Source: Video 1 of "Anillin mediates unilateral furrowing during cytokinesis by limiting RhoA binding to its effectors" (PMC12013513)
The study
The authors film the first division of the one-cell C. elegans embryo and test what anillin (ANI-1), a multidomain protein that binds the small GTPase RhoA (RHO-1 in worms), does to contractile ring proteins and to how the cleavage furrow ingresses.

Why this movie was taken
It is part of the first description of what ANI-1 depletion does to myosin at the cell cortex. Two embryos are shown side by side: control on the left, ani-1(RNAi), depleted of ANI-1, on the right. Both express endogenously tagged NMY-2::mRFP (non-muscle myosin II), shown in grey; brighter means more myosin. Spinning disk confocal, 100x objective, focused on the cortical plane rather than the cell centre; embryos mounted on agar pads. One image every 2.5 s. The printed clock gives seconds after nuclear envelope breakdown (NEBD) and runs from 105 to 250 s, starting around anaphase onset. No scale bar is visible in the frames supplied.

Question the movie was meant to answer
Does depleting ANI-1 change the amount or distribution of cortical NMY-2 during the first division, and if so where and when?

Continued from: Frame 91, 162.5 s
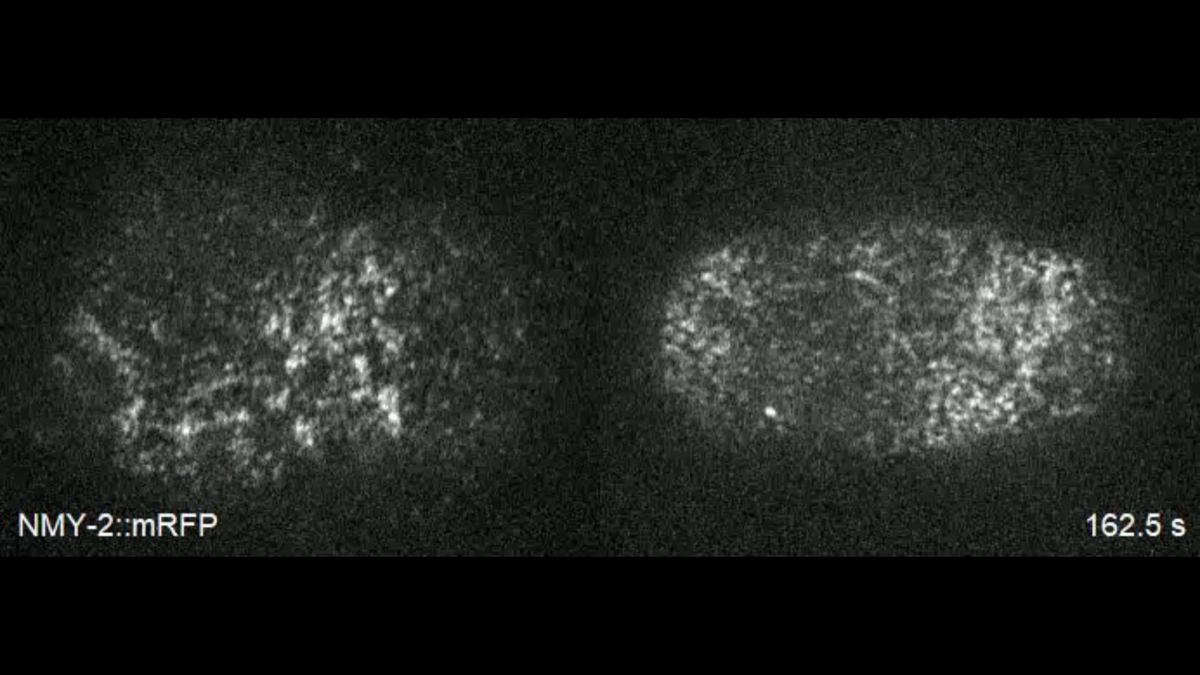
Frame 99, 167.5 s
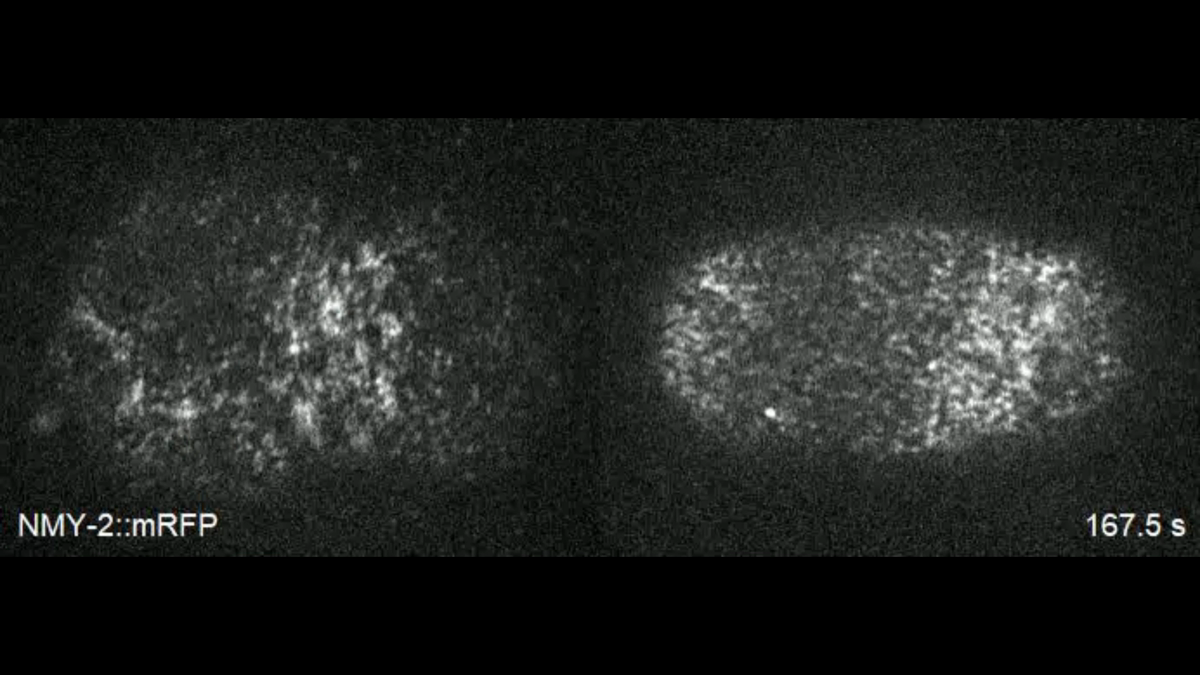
The ANI-1-depleted embryo has now built an equatorial myosin zone without focusing it. NMY-2 puncta fill the gap between its two flank patches, making a nearly continuous but finely granular zone, a little over a quarter of embryo length wide against slightly under a quarter in the control. So my view that its myosin failed to link across the equator no longer holds: recruitment spans the visible cortex, probably through RHO-1 activation that does not need normal ANI-1 levels. The mid-anterior strands dissolve within 5 s, while cortex near the anterior pole keeps creeping toward one flank by about 1% of embryo length, opposite to the control.

The control cortex still rotates, but by about 3-4% of embryo length over 5 s, somewhat less than before. Its NMY-2 remains in coarser clusters, with a weak meshwork between them at the trailing side, and posterior cortex still creeps toward the equator by about 1%. The anterior strands and foci dim, probably as filaments disassemble outside the equator. The contrast so far is in clustering more than in spread or arrival; neither embryo has a clear furrow.

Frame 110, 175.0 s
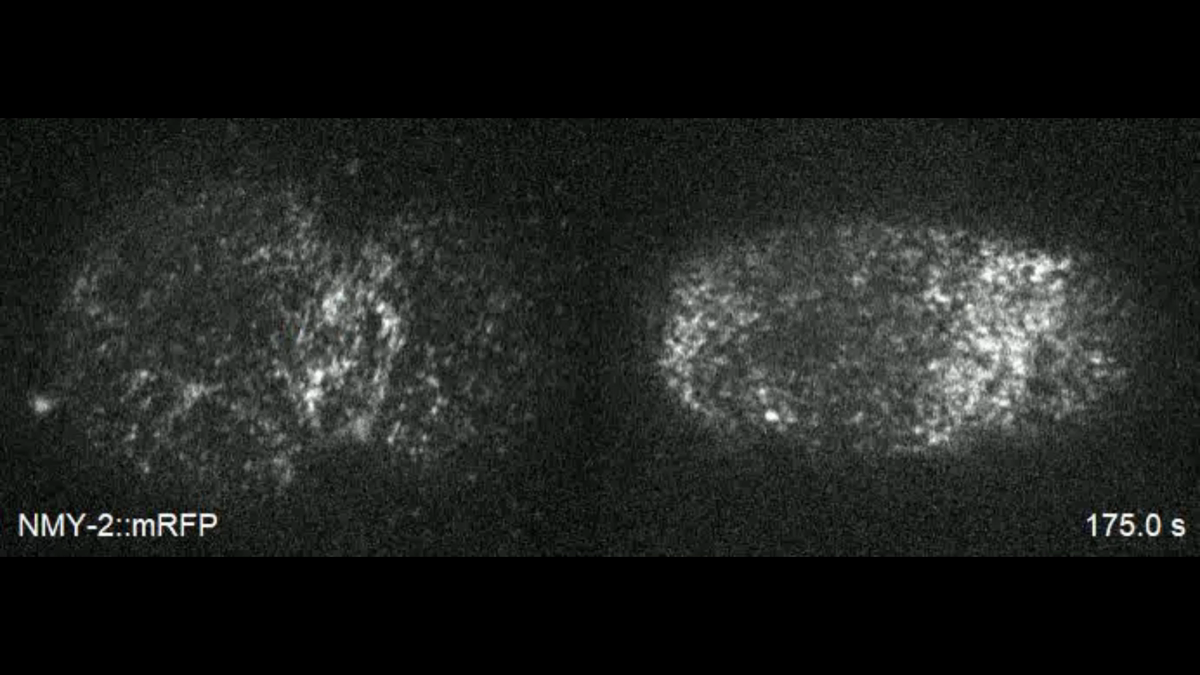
The control embryo is turning its equatorial myosin into a ring-like array and beginning to furrow. By 172.5-175 s its outline dips shallowly at the equator on both flanks, and NMY-2 clusters give way to streaks around the circumference, probably as contraction aligns actin and myosin. Some anterior foci move toward the equator, so long-axis flow now also comes from the anterior side, while posterior cortex keeps flowing in. Rotation slows to 2-3% of embryo length over 7.5 s, and the equatorial cortex on the trailing side moves about half as far again as that on the leading side. The cortex between them therefore shortens by about 2%, a small but consistent circumferential contraction, although curvature at the new furrow could contribute.

In the ANI-1-depleted embryo, the equatorial zone brightens and its posterior edge sharpens, so the broad zone is now modestly narrowing. NMY-2 thus keeps accumulating without visible streaks or a furrow; weak bundling or later timing could explain this. Cortex near the anterior pole turns by nearly 2% of embryo length while the equatorial zone hardly moves, so this cortex twists slowly rather than rotating as one sheet.

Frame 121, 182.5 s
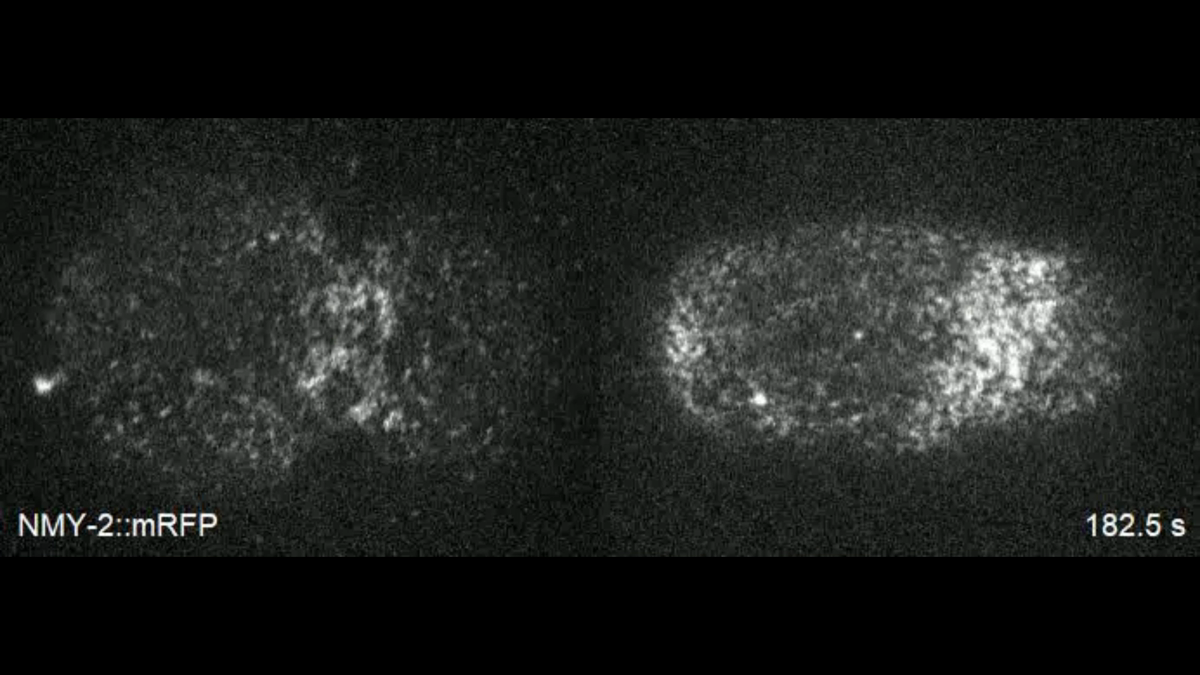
The control embryo's furrow is deepening while its equatorial cortex shortens around the circumference. The outline indents further, more plainly on the trailing flank. Anterior strands and the trailing equatorial cortex still rotate by about 3% of embryo length over 7.5 s, and the leading side by about 2%, so the cortex between them shortens by roughly 3%. This repeated convergence favours contraction, although inward curvature probably adds to it. The circumferential streaks have partly given way to a clustered mesh, so the alignment I described is not yet stable. Some dimming may reflect furrow cortex sinking out of focus.

In the ANI-1-depleted embryo, the broad zone narrows from about a quarter to just over a fifth of embryo length as neighbouring mid-cortex myosin thins, through flow or local disassembly. NMY-2 remains dense but finely granular, without a clear furrow, so abundant equatorial myosin is not yet producing more than slight ingression. The anterior punctum fades, but a new one beside it drifts nearly 2% of embryo length toward the same flank, in step with cortex near the pole. The anterior cortex is therefore turning, opposite to the control and ahead of its own equator.

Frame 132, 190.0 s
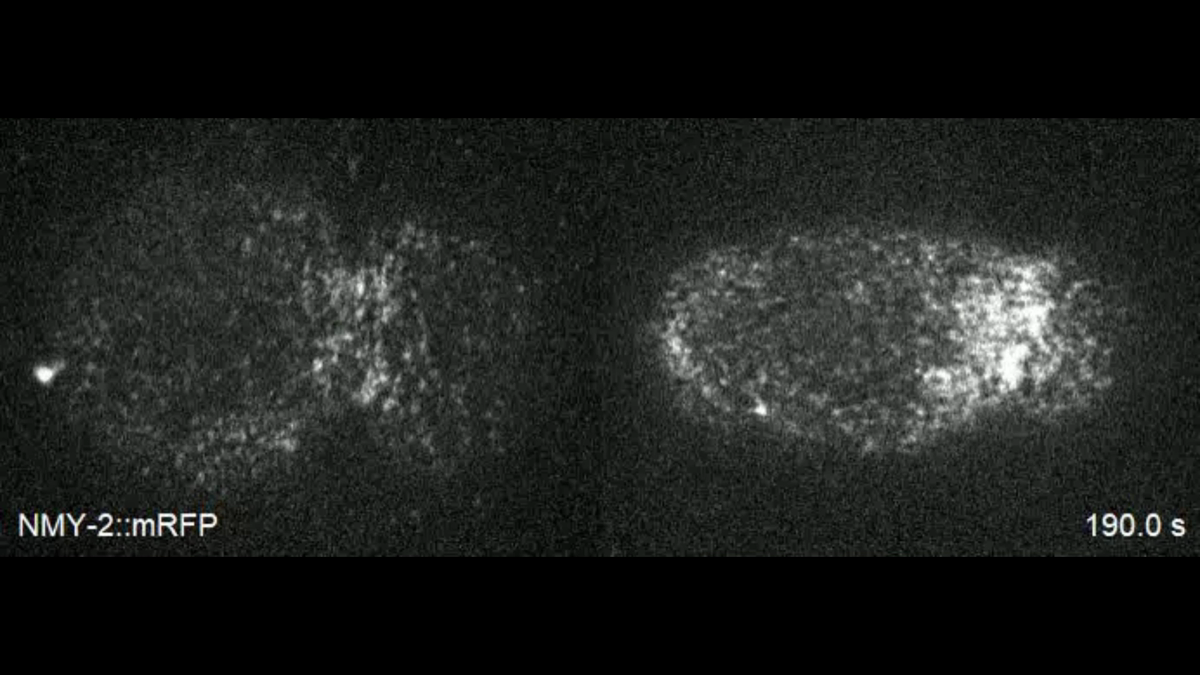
The control ring is now visibly constricting. Both flanks indent further, narrowing the cortex between the furrow tips by roughly a tenth in 7.5 s, and NMY-2's clustered mesh gives way to rows of foci running around the circumference. Contraction probably aligns actin and myosin again, as it did briefly at 172.5-175 s. The trailing equatorial cortex moves slightly more than the leading side, so rotation, at about 3% of embryo length, and shortening still overlap, while anterior myosin gathers into a patch by the trailing furrow shoulder, partly through turnover.

The ANI-1-depleted embryo shows its first clear shape change. One flank flattens and draws inward beside the myosin zone, and the other moves about half as far. This is probably early ingression, though a small focus change could contribute. NMY-2 there merges into brighter, coarser patches, weakening my view that it stays finely granular, but the zone narrows only slightly and forms no clear circumferential array. The anterior cortex keeps turning opposite to the control, by about 3% of embryo length near the pole, and the equatorial zone begins to follow. With NMY-2 dense before much indentation, its organisation, rather than its supply, probably limits furrowing here.

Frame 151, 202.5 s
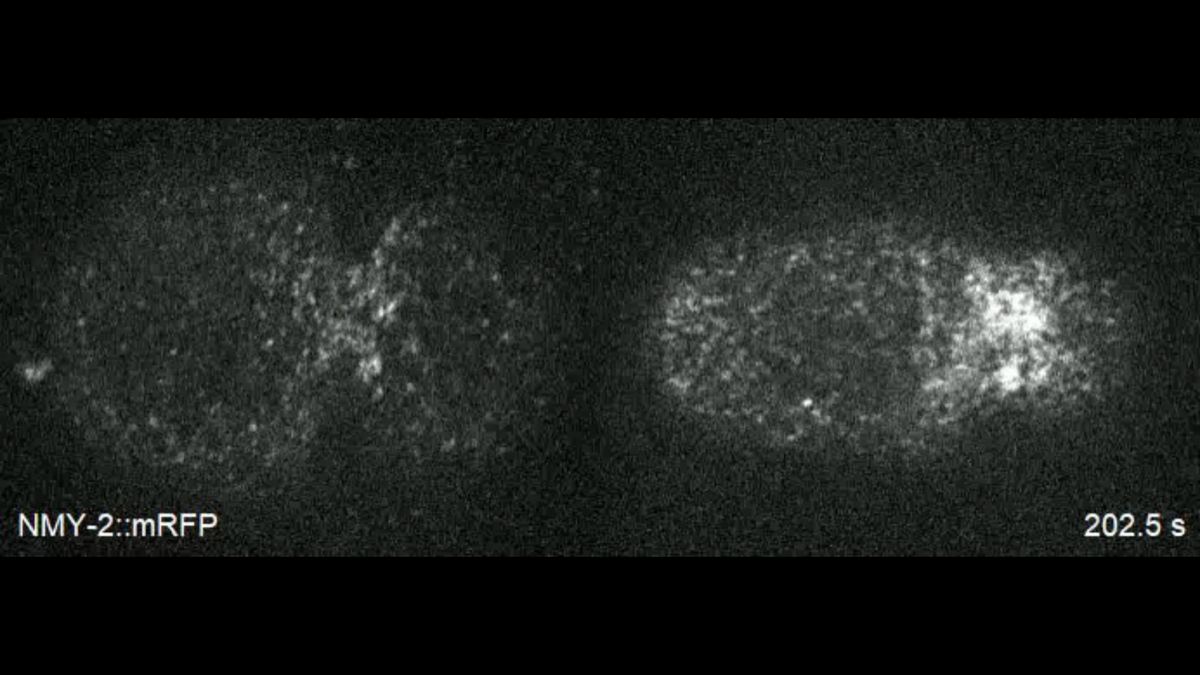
The control embryo keeps constricting its ring. Both flanks cut further inward, and the neck between the furrow tips loses roughly another tenth of its width in 12.5 s. The trailing-side NMY-2 clump moves inward about twice as far as the leading side, so shortening now matters about as much as the remaining rotation of 1-2% of embryo length. The circumferential rows become an uneven mesh with an oblique chain along the posterior lip, and the anterior patch disperses by about 200 s, probably through filament turnover. Furrow cortex leaving the focal plane likely adds to the equatorial dimming.

The ANI-1-depleted embryo now gives its myosin zone a compact core. NMY-2 dims on the anterior side, leaving a denser posterior core, although the zone as a whole stays about a fifth of embryo length wide, and the brightest flank clump shrinks while shifting only 1-2% of embryo length with its surroundings. Local disassembly therefore explains this better than flow. Both flanks now draw in slightly beside the zone, supporting early ingression, but the furrow remains far shallower than the control's. The cortex turns opposite to the control, by about 6% of embryo length near the anterior pole but only 2% at the equator. Dense myosin is still not arranged into a clear circumferential band.

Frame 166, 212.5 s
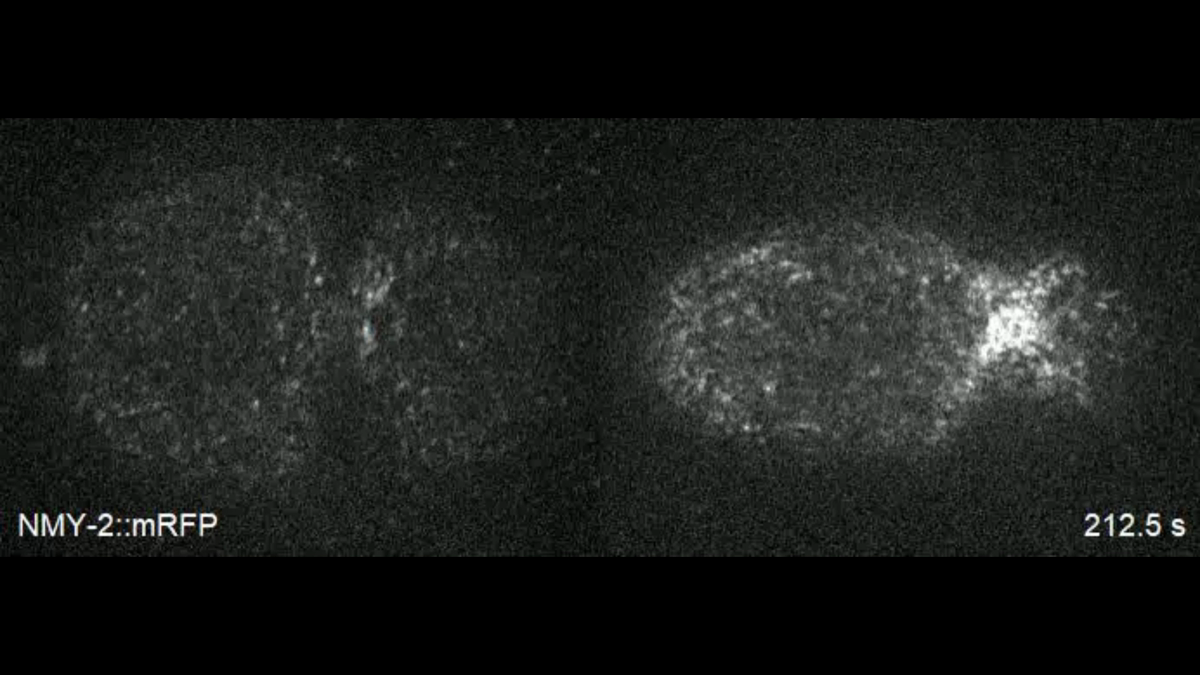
The ANI-1-depleted embryo is now clearly furrowing. Both flanks cut in, most quickly after 205 s, and its waist loses roughly a fifth to a third of its width in 10 s. NMY-2 concentrates at this waist: the separate flank clump fades by about 207.5 s while the main patch grows compact, with arms of myosin running onto the lobes' shoulders. Contraction probably gathers the patch, alongside the local disassembly noted earlier. The whole zone also shifts about 3% of embryo length around the circumference, so this cortex now rotates visibly even at the equator, opposite to the control. Ingression is therefore late rather than lost, and I overstated the need for ordered myosin, since no clear circumferential band precedes it.

The control's ring has probably ingressed below the imaged cortex. NMY-2 across the neck first thins, then splits by 210 s into foci on the anterior and posterior furrow lips, with a dark gap between. Those foci also dim, by disassembly or by sinking out of focus, so the depleted embryo's brighter equator cannot now be read simply as more total ring myosin.

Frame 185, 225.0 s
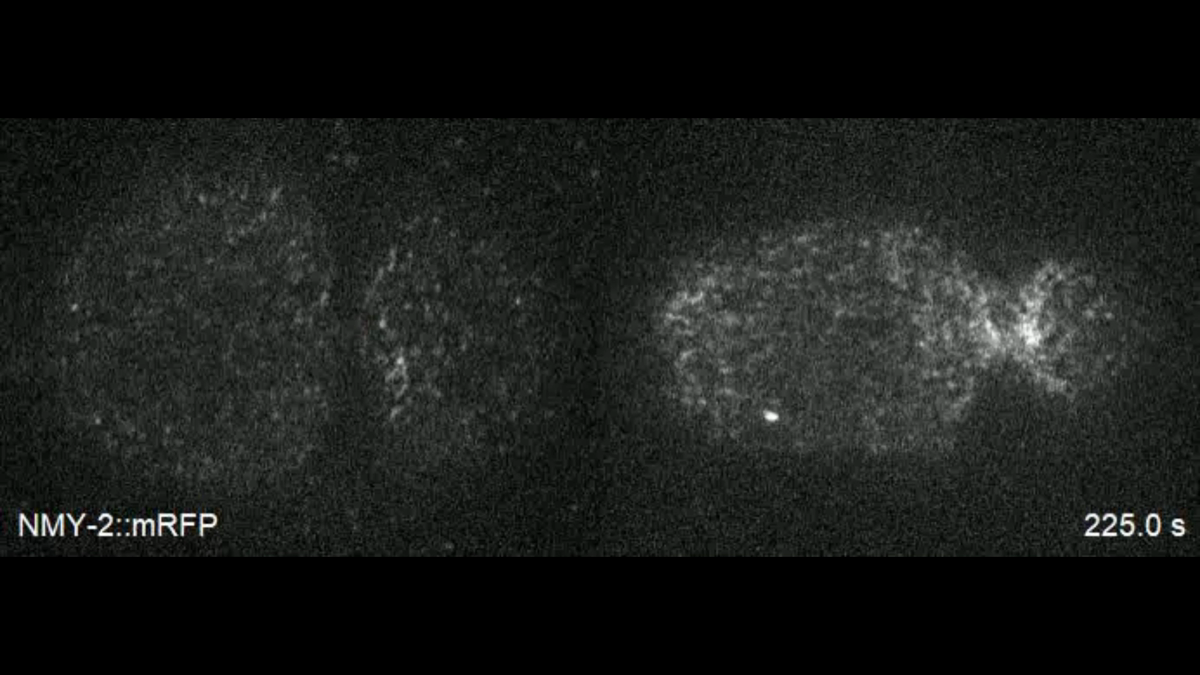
The ANI-1-depleted embryo now takes its ring inward, much as the control did earlier. Its waist narrows further by roughly a tenth up to 220 s, after which fading myosin hides its true width. From about 217.5 s the compact NMY-2 patch dims and loosens, and by 222.5-225 s it parts into clusters on the anterior and posterior furrow lips, with a darker gap between. The control split this way by 210 s, so the depleted ring passes the imaged cortex perhaps 12-15 s later, although focal depth affects both times. Having furrowed later, it covers this step at least as quickly, suggesting that ANI-1 loss delays ingression more than it weakens it. Sinking furrow cortex probably explains much of the dimming, with disassembly contributing. An anterior punctum brightens sharply and drifts toward one flank; cortex near the anterior pole moves the same way by about 4-5% of embryo length, so the punctum rides on a cortex that is still rotating.

In the control, myosin on the posterior lip disperses into a patchy chain while a cluster farther along draws slightly toward the furrow. Anterior lip foci largely fade, and this plane cannot show whether its ring has closed.

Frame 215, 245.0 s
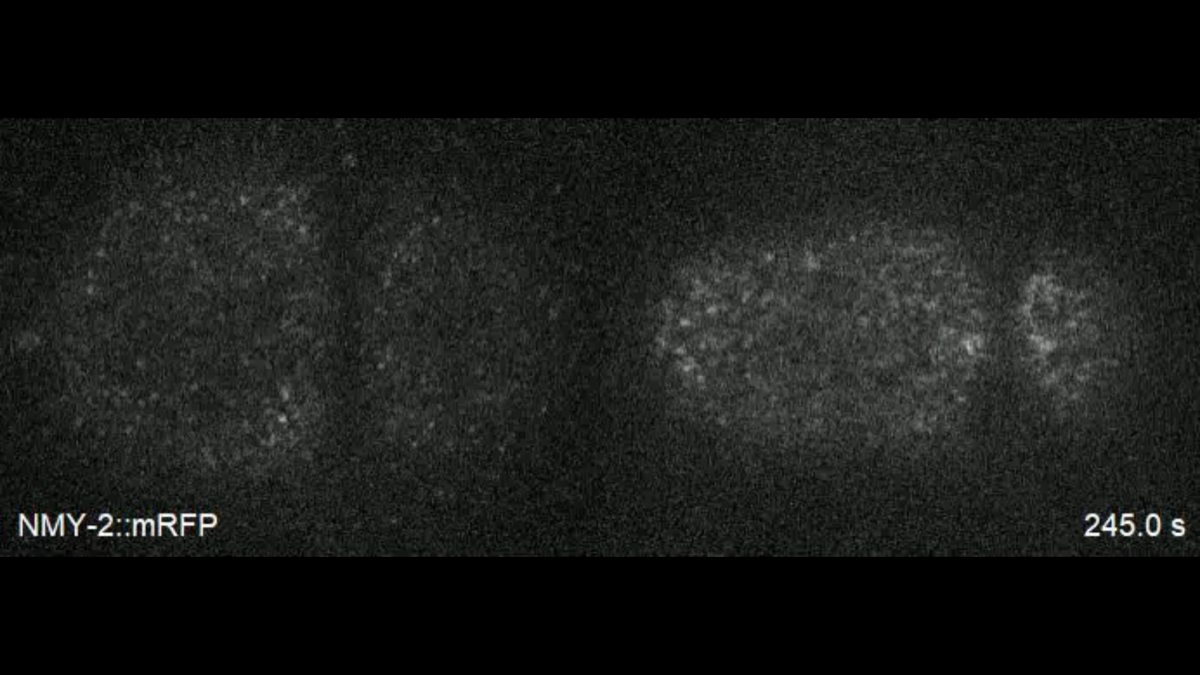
The ANI-1-depleted embryo finishes drawing its furrow below the imaged cortex and begins clearing myosin from the furrow lips. The neck thins to a faint bridge by 230 s and is replaced by a dark gap by 235 s. NMY-2 stays bright on the posterior lip until about 235 s, then dims into a ragged outline at that cell's furrow-facing edge, while the anterior lip keeps one small cluster. Filament disassembly as RHO-1 signalling falls probably contributes, along with curving of the cortex out of focus and perhaps bleaching. Its anterior cortex becomes more distinctly punctate, as if a diffuse meshwork resolves into separate foci.

The control's posterior lip chain also breaks up, and is nearly gone by 240-245 s, while weak foci appear on both shoulders of its anterior cell. The depleted embryo therefore follows a similar sequence later, and its remaining lip myosin could reflect that delay. Its bright anterior punctum vanishes by 230 s, weakening my aggregate reading unless it left the plane. Neither view shows whether the rings have closed.

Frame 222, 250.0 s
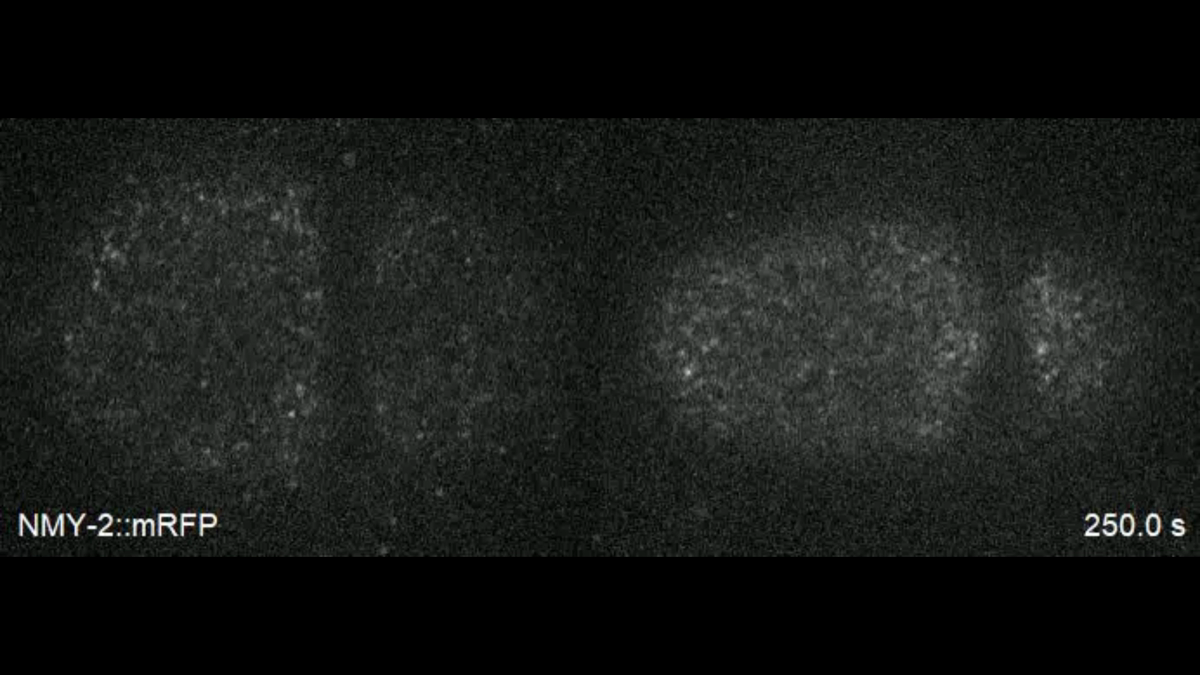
The ANI-1-depleted embryo goes on dismantling its furrow-lip myosin, about as expected if it simply trails the control. The ragged NMY-2 outline on its posterior cell opens within 5 s into a few separate foci, and the compact cluster on its anterior lip loosens into a dim patch. Filaments probably disassemble faster than they are replaced as RHO-1 activity falls, though cortex curving out of focus would look similar. The anterior puncta also dim, leaving one bright spot near the pole, so the resolving meshwork I described at 245 s was probably a passing fluctuation.

The control's posterior cell is almost free of distinct foci, while its anterior cell keeps weak foci along the furrow-facing edge and gains a small cluster on one anterior flank.

Across the movie, ANI-1-depleted cortex recruits abundant equatorial NMY-2 in a finer mesh, focuses it later, furrows later, and rotates later, more slowly and the opposite way. These single embryos cannot establish a difference in total myosin.

